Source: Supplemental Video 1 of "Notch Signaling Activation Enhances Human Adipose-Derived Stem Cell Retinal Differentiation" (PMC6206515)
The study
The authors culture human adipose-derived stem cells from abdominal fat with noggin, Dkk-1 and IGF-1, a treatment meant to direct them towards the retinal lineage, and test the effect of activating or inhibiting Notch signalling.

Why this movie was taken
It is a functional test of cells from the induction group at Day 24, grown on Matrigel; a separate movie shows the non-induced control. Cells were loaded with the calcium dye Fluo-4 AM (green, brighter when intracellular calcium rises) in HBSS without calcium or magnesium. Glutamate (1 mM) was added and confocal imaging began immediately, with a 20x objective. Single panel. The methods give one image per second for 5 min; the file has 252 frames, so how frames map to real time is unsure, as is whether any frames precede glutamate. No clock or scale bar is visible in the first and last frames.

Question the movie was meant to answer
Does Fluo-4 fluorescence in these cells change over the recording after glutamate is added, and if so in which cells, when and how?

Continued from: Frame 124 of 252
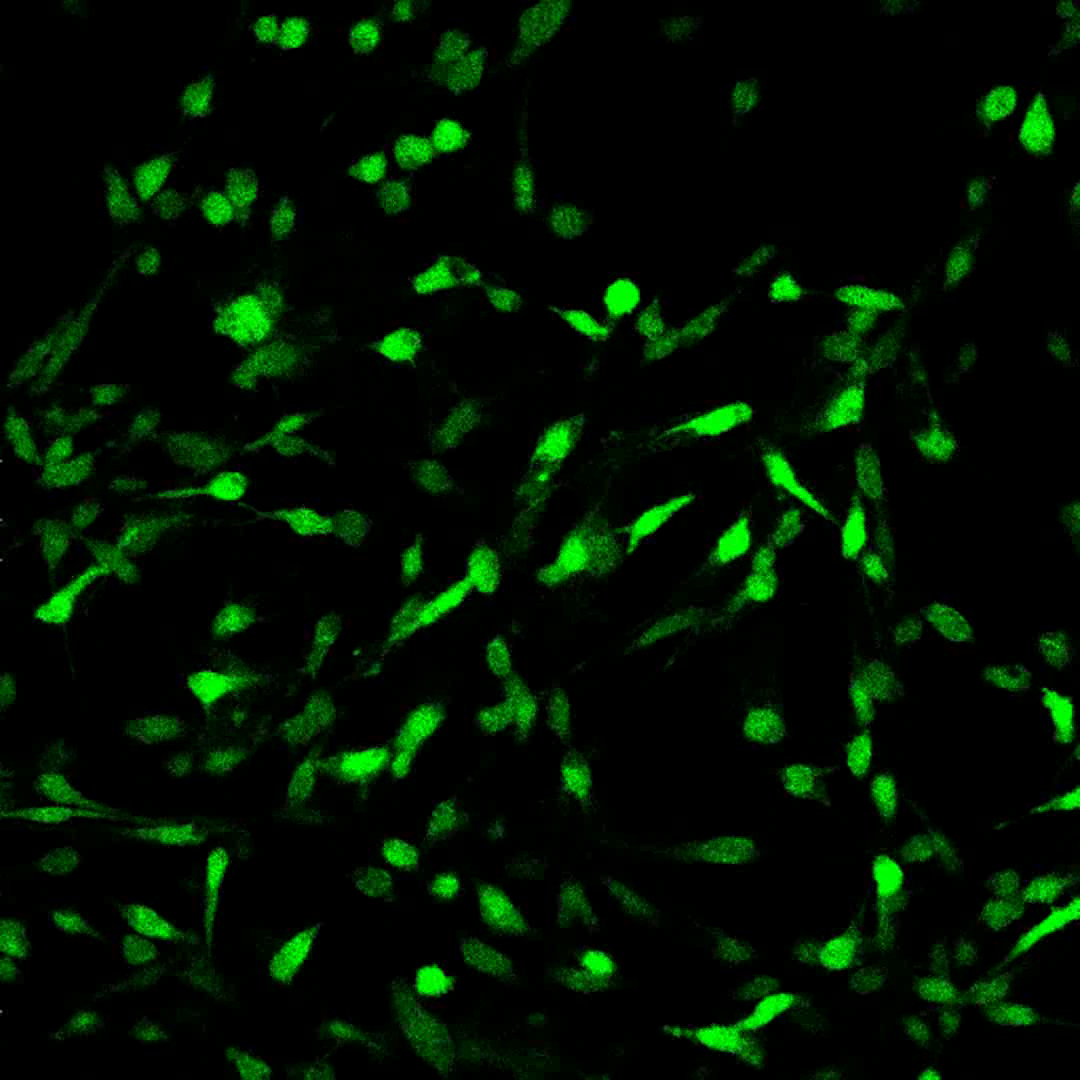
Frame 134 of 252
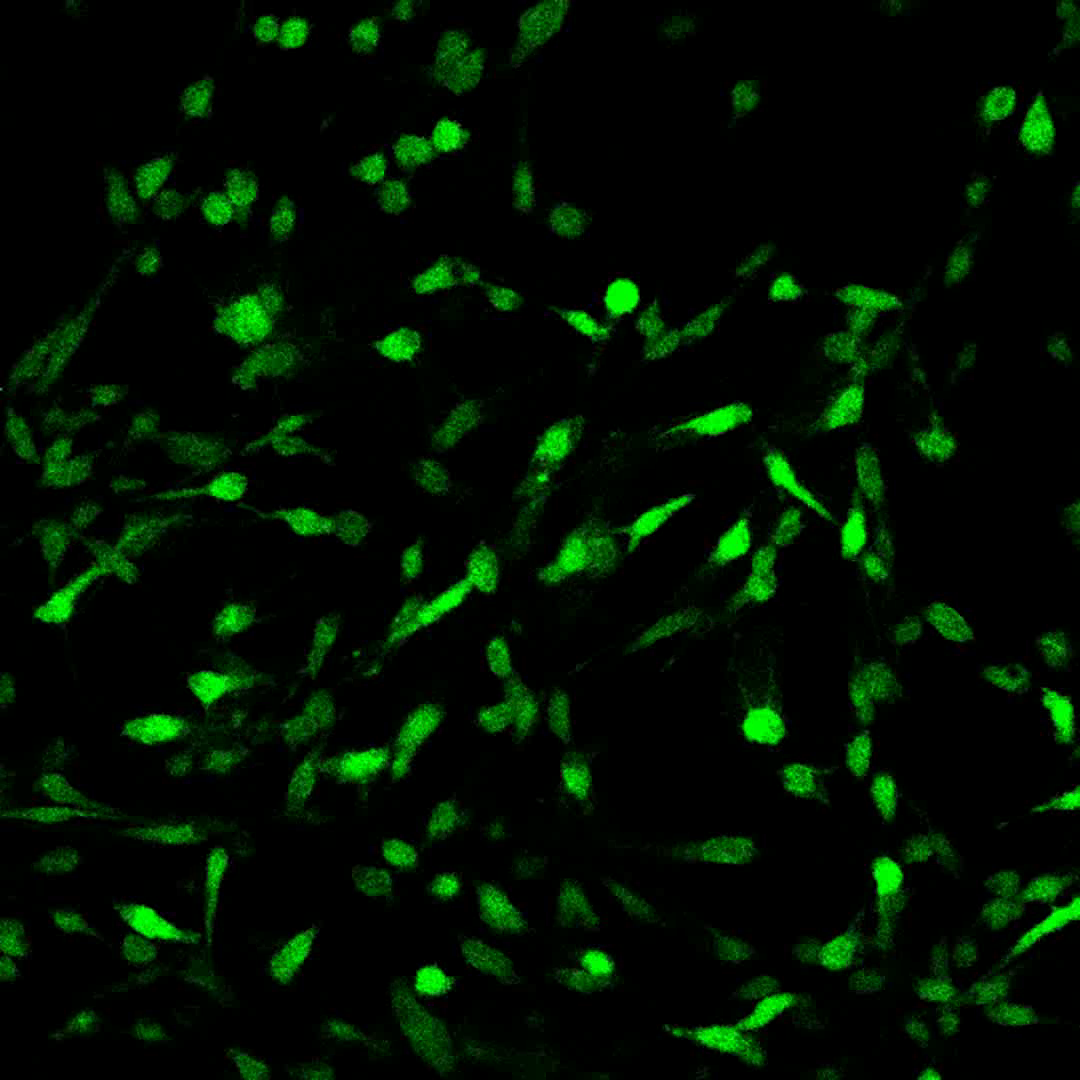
Calcium release is still recruiting late cells, so "almost stopped" was premature. The solitary rounded cell right of the lower centre, which I read as weak release, was only in the slow foot of a full response: from its moderate level it climbs sharply by about frame 129 and saturates soon after, as a fan of fine extensions becomes visible, probably existing processes lit by rising calcium. A slow build-up followed by a steep rise fits regenerative release, in which IP3 receptors, sensitised by calcium, amplify a weak early signal.

At lower left, an oval cell goes from dim to bright between frames 127 and 129, and an elongated cell further down, already moderately bright, rises more gradually to near saturation by frame 134. Neither clearly touches a newly active cell, so delayed individual thresholds remain the simplest reading.

Elsewhere recovery continues slowly: the large diffuse central body loses more of its bright end, and the spindle left of centre dims slightly, while the central rounded responder stays saturated.

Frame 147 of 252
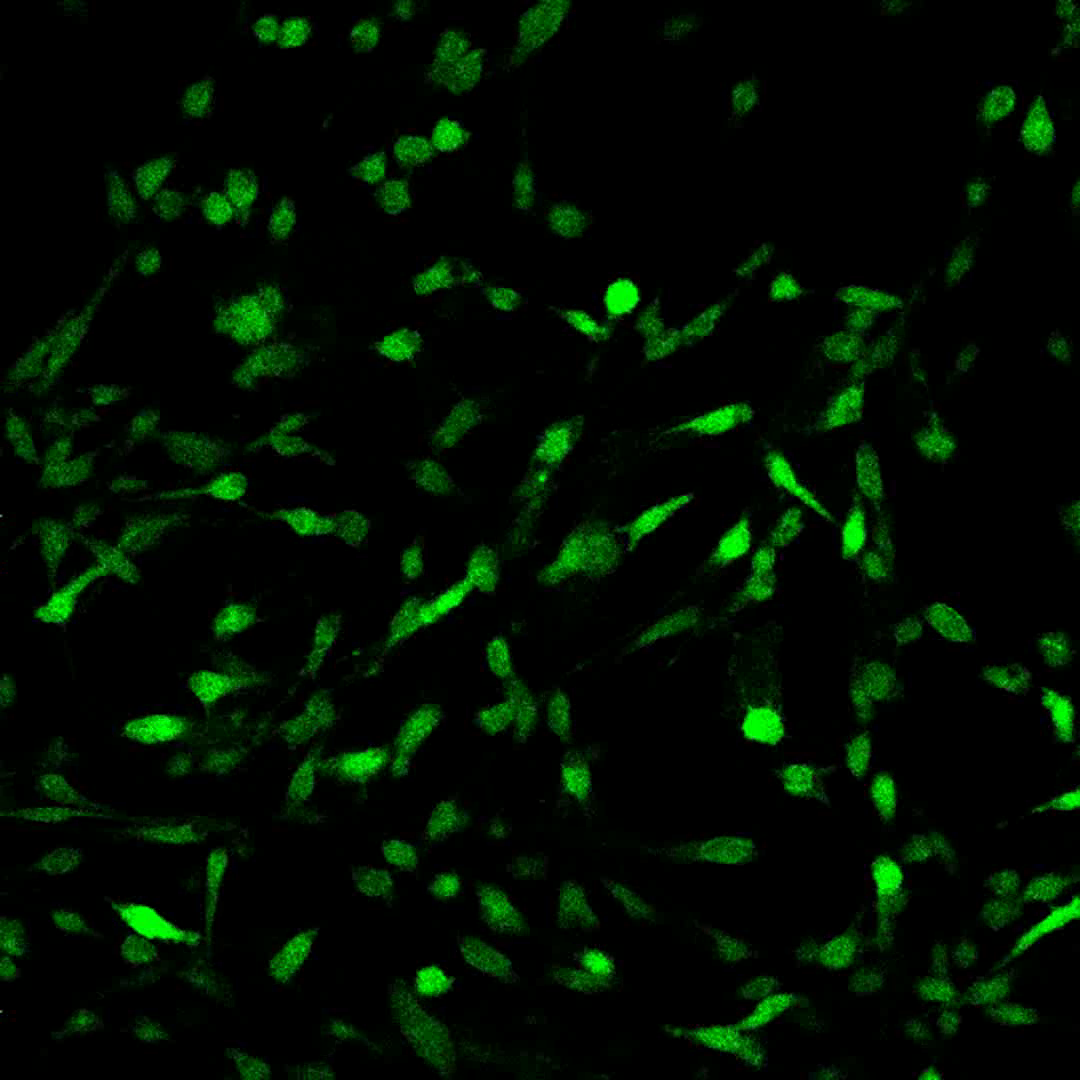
Recovery is now the main process, and no previously quiet cell clearly begins a calcium response. The large diffuse central body loses its bright end, and by frame 147 Fluo-4 is nearly even across it, which fits clearance or calcium evening out but still does not settle whether this is one cell or two. The spindle left of centre, the forked central spindle and the large clustered body at upper left also dim slightly, probably as pumps slowly outpace release; cells that never responded do not fade with them.

Late responders behave differently. The elongated cell at lower left finishes its gradual rise and now saturates along most of its body, while the solitary cell right of the lower centre stays saturated. So the cells are out of step: each seems to run its own release and recovery from its own onset. The central rounded responder, active far longer, has still not come down, so duration also varies, perhaps with pump capacity, store content or membrane damage.

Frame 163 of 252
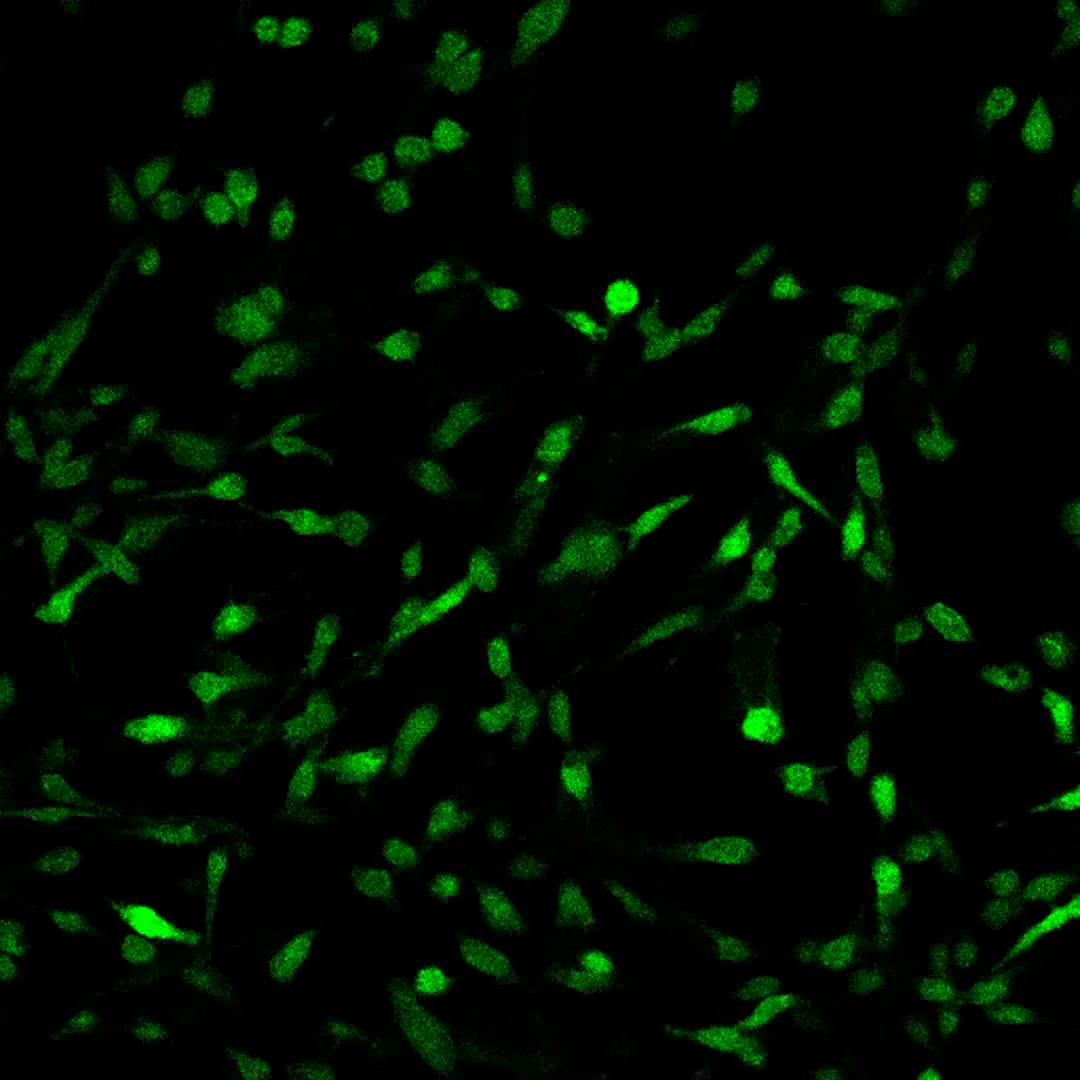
Recovery continues, and no quiet cell clearly begins a new calcium response. The solitary late responder right of the lower centre, saturated since about frame 130, has dropped below saturation over the upper part of its body by frame 163. The forked central spindle, the spindles right of it and the large clustered body at upper left also lose a little more Fluo-4 signal. Pumps are probably outpacing release from partly emptied stores.

Recovery does not simply follow the order of firing. The central rounded responder fired far earlier than the solitary cell, yet it stays mostly saturated, losing a little at most along its edge. The late elongated cell at lower left also remains high. Clearance capacity, store content or membrane integrity probably differs between cells.

In the elongated cell above the large diffuse body, a compact spot becomes sharper while the surrounding cytoplasm stays much dimmer. Compartmentalised dye or a small focus shift explains this better than a new cytosolic signal.

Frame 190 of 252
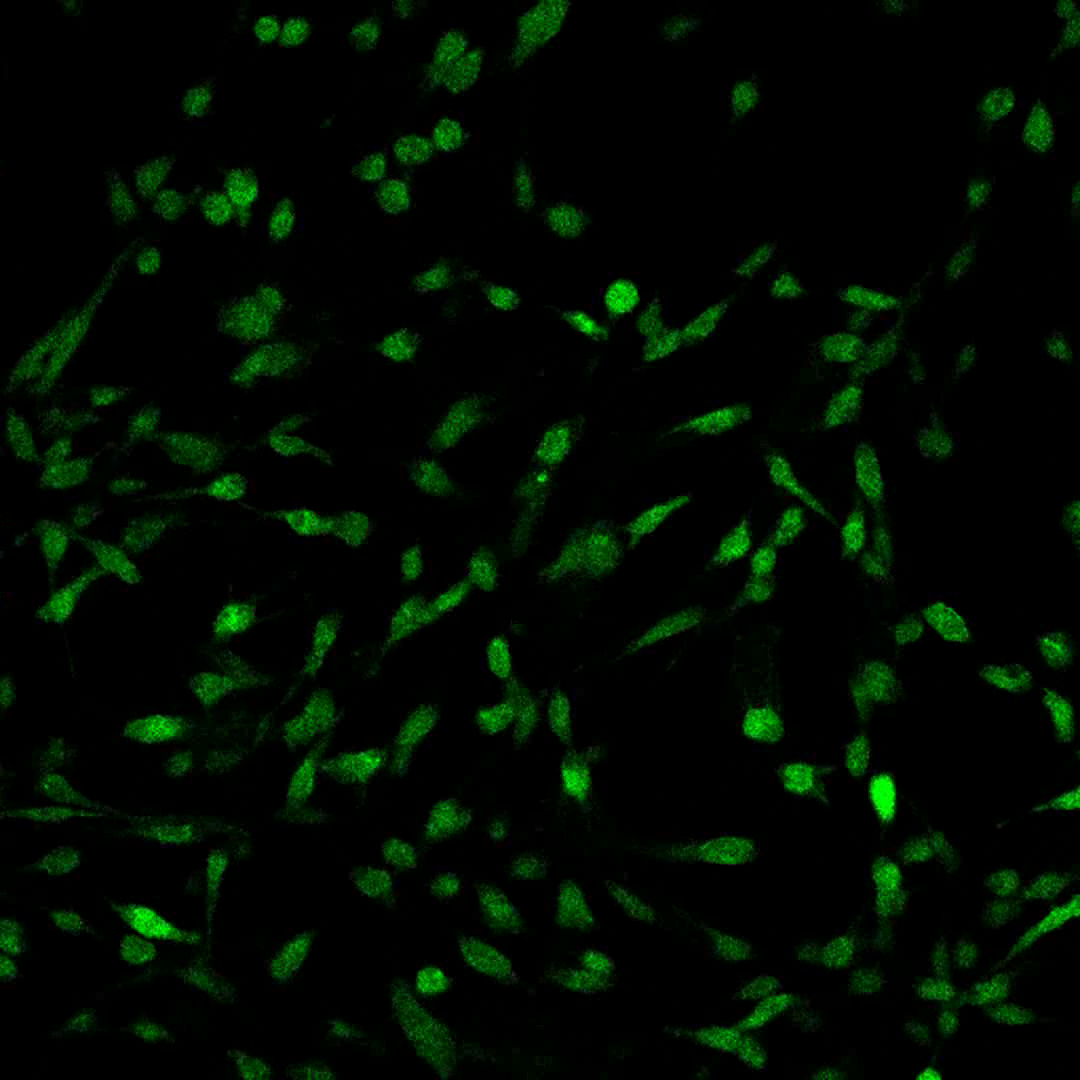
Calcium is now falling even in the cells that held it longest, while one cell goes the other way. The central rounded responder, mostly saturated until frame 163, drops gradually below saturation across its body by frame 190. The late elongated cell at lower left and the solitary late responder also fall, and the latter's fan of extensions fades. Pumps are probably outpacing release here at last. This weakens the idea that membrane damage was holding calcium high, although dye leakage could also lower Fluo-4.

An oval cell in the right-hand chain rises from about frame 163 and saturates over most of its body by frame 190. This is the formerly very faint cell near the right margin that already fired by frame 49; its signal then peaked around frames 80-90, slipped by about a fifth and levelled off without returning to its start. So this is a second rise on top of an unfinished first response, perhaps from partly refilled stores. It climbs over some thirty frames, much more slowly than the first rise. Its neighbours along the chain do not brighten with it, so its own store release is the simplest reading. Calcium signalling has not ended.

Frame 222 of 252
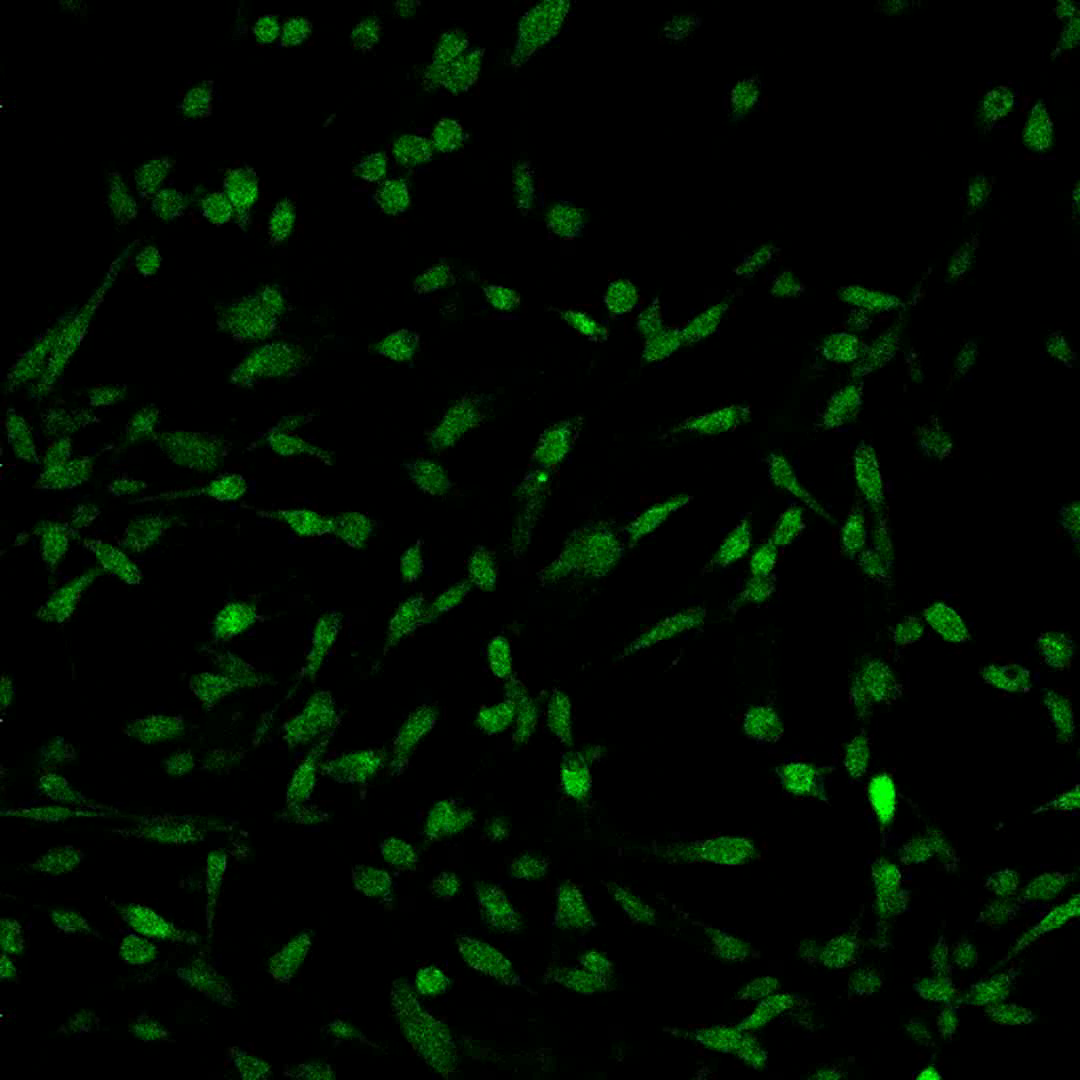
Calcium is settling towards a lower, more uniform level across the population, and no quiet cell clearly starts a response. The central rounded responder, one of the slowest to recover, dims steadily and by frame 222 is close to the moderate Fluo-4 level of its neighbours. The solitary late responder and the elongated cell at lower left fall too, and the former's fan of extensions is now almost invisible, probably because calcium dropped in those thin processes rather than because they retracted. Pumps have probably largely overtaken release, with dye loss contributing at most; cells that never responded keep their level.

The oval cell in the right-hand chain is the clear exception: it stays saturated over most of its body, reaching its highest level around frames 200-215, while adjacent cells remain moderate. This sustained, isolated rise again gives no sign of spread along the chain. Continued release or poor clearance could hold its calcium high, but failing calcium control in a damaged cell is also possible, since no clear recovery is visible yet.

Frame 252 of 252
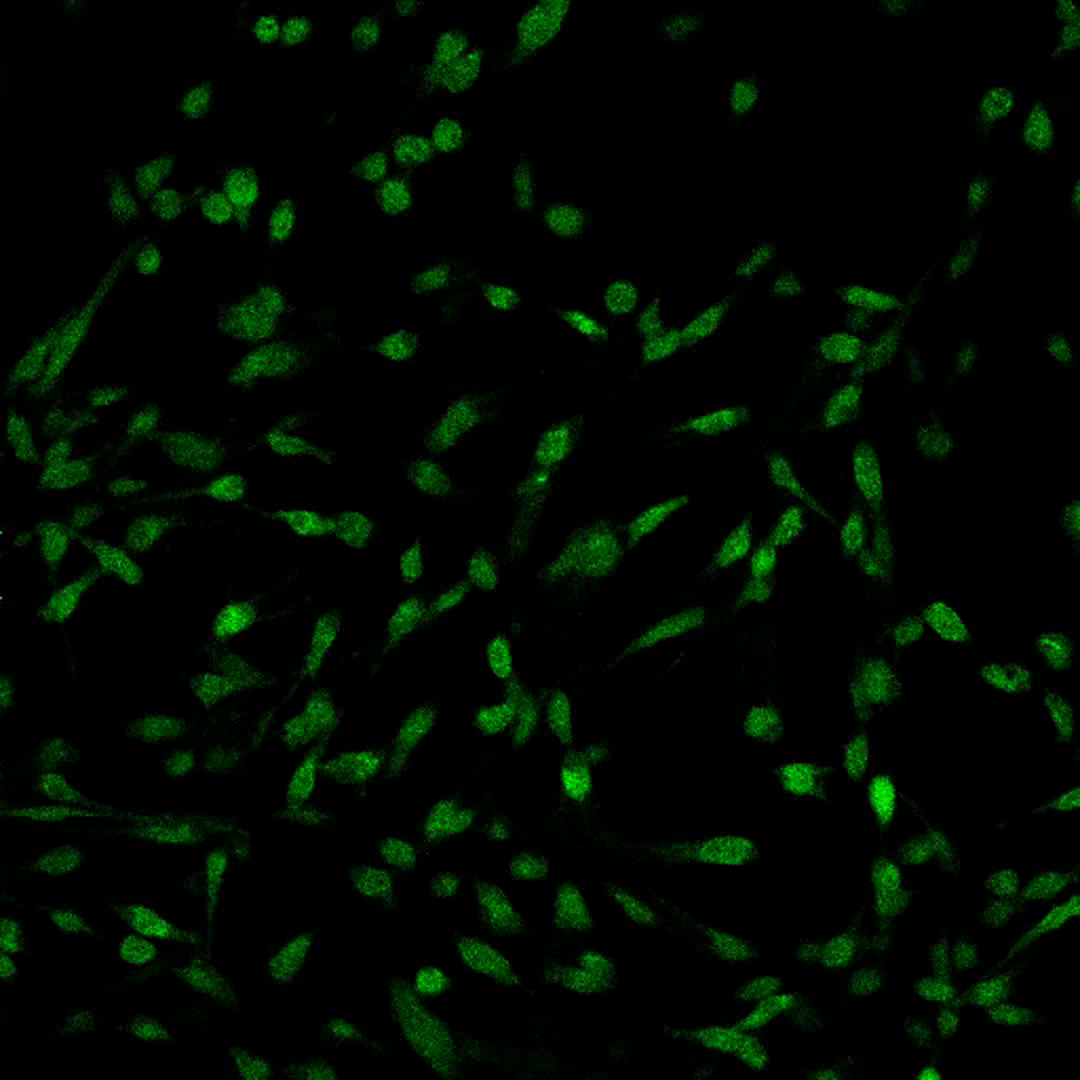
The last strongly active cell is now recovering. The oval cell in the right-hand chain shrinks back from saturation steadily from about frame 222, is saturated over only about a third of its core by frame 242, and is below saturation throughout by frame 252, though still brighter than its neighbours. Pumps are probably overtaking release there too, so its high calcium looks more like a long second response than the lasting loss of calcium control I suggested, although dye leakage could also lower the signal.

The rest of the population changes little and no quiet cell begins a response, so release has largely subsided by the end. Recovery is not quite complete: mid-field responders end about half as bright again as they began, while non-responders there are nearly unchanged.

Over the whole movie, about half the cells rose, most of them steeply, earliest near the edges of the field, and recovered slowly. This fits individually triggered store release under a shared, unevenly arriving stimulus better than a wave passed from cell to cell or fast neuronal firing. Glutamate is the likely trigger, but receptor blockers would be needed to show that, and the response does not itself establish retinal identity.

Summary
These fat-derived cells mostly behave as individually triggered calcium-releasing units under a shared stimulus. Glutamate probably acts on receptors that trigger store release, since the bath has no added calcium, and pumps then clear it, but the movie does not identify the receptor or calcium source. Such machinery is plausible here: in fat-derived stromal cells, ATP responses persist without external calcium and need phospholipase C and filled stores (PMC6298923). Nearly all cells stayed quiet until about frame 38. About half the cells then drove Fluo-4 upward, most of them steeply and many to saturation within a few frames. The first responders lay almost all near the edges of the field; median onset was about frame 54 in the outer part and 66 in the inner part, as expected if the stimulus arrived unevenly. Recruitment was brisk to about frame 62, slowed through frame 101, and continued in isolated cells to about frame 134. In several cells calcium rose first at one end or in a process, as expected for regenerative release. Recovery began in the branched upper cell by frame 62, and a typical cell stayed above half its peak rise for about 64 frames. Cells that never responded kept their average level, so bleaching explains little of this. Frames may be about a second apart, but this is unconfirmed.

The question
Yes, Fluo-4 changes in many cells, both rounded and spindle-shaped, solitary and touching, while others stay near their starting level. Compare frame 1 (mostly quiet), frames 57 and 91 (many saturated), frame 134 (partial recovery, with late responders) and frame 252 (mostly low to moderate). Steep onsets fall mainly in frames 38-134, with slow falls. In the non-induced control movie, about fifteen cells also rise, mostly around frames 90-115, from a far dimmer baseline; none saturates and nearly all return to about their starting level. So induction goes with many more, earlier and brighter responses, but responding is not unique to induced cells, and dye loading or imaging gain may differ. The movie answers only partly for glutamate: the addition time is unmarked and saturation hides peaks. A slow focus change, with cells at the top fading and faint cells at the bottom emerging and staying visible, makes start-to-end comparisons unsafe there. The response does not establish retinal or neuronal identity.

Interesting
1. The oval cell in the right-hand chain is barely visible in frame 1, fires by frame 49, slips by about a fifth, and rises again from about frame 163 to a higher peak near frame 210. This is a second rise, perhaps from partly refilled stores. The timing is clear; the mechanism is of low to moderate confidence. Test with a ratiometric dye, and block store refilling with thapsigargin.

2. The solitary cell right of the lower centre climbed slowly from about frame 100, then steeply by about frame 129. This suggests a release threshold that sets each cell's delay, like the all-or-nothing responses seen in other cells with IP3 receptors (PMC11011116). The kinetics are clear; the mechanism is moderately likely. Test with glutamate doses, group I metabotropic receptor antagonists and IP3 receptor blockade.

3. Responders within about a cell length of each other fire closer in time than chance predicts, by about 11 frames on average against about 19, even allowing for the edge-first order, yet many touching partners never fire. The spindle left of centre, which touches an earlier responder, began its rise in mid-body and not at the contact. Released ATP, shared local glutamate or selective gap junctions could explain this; confidence is low. Test with carbenoxolone, apyrase, and uncaging IP3 in one cell.

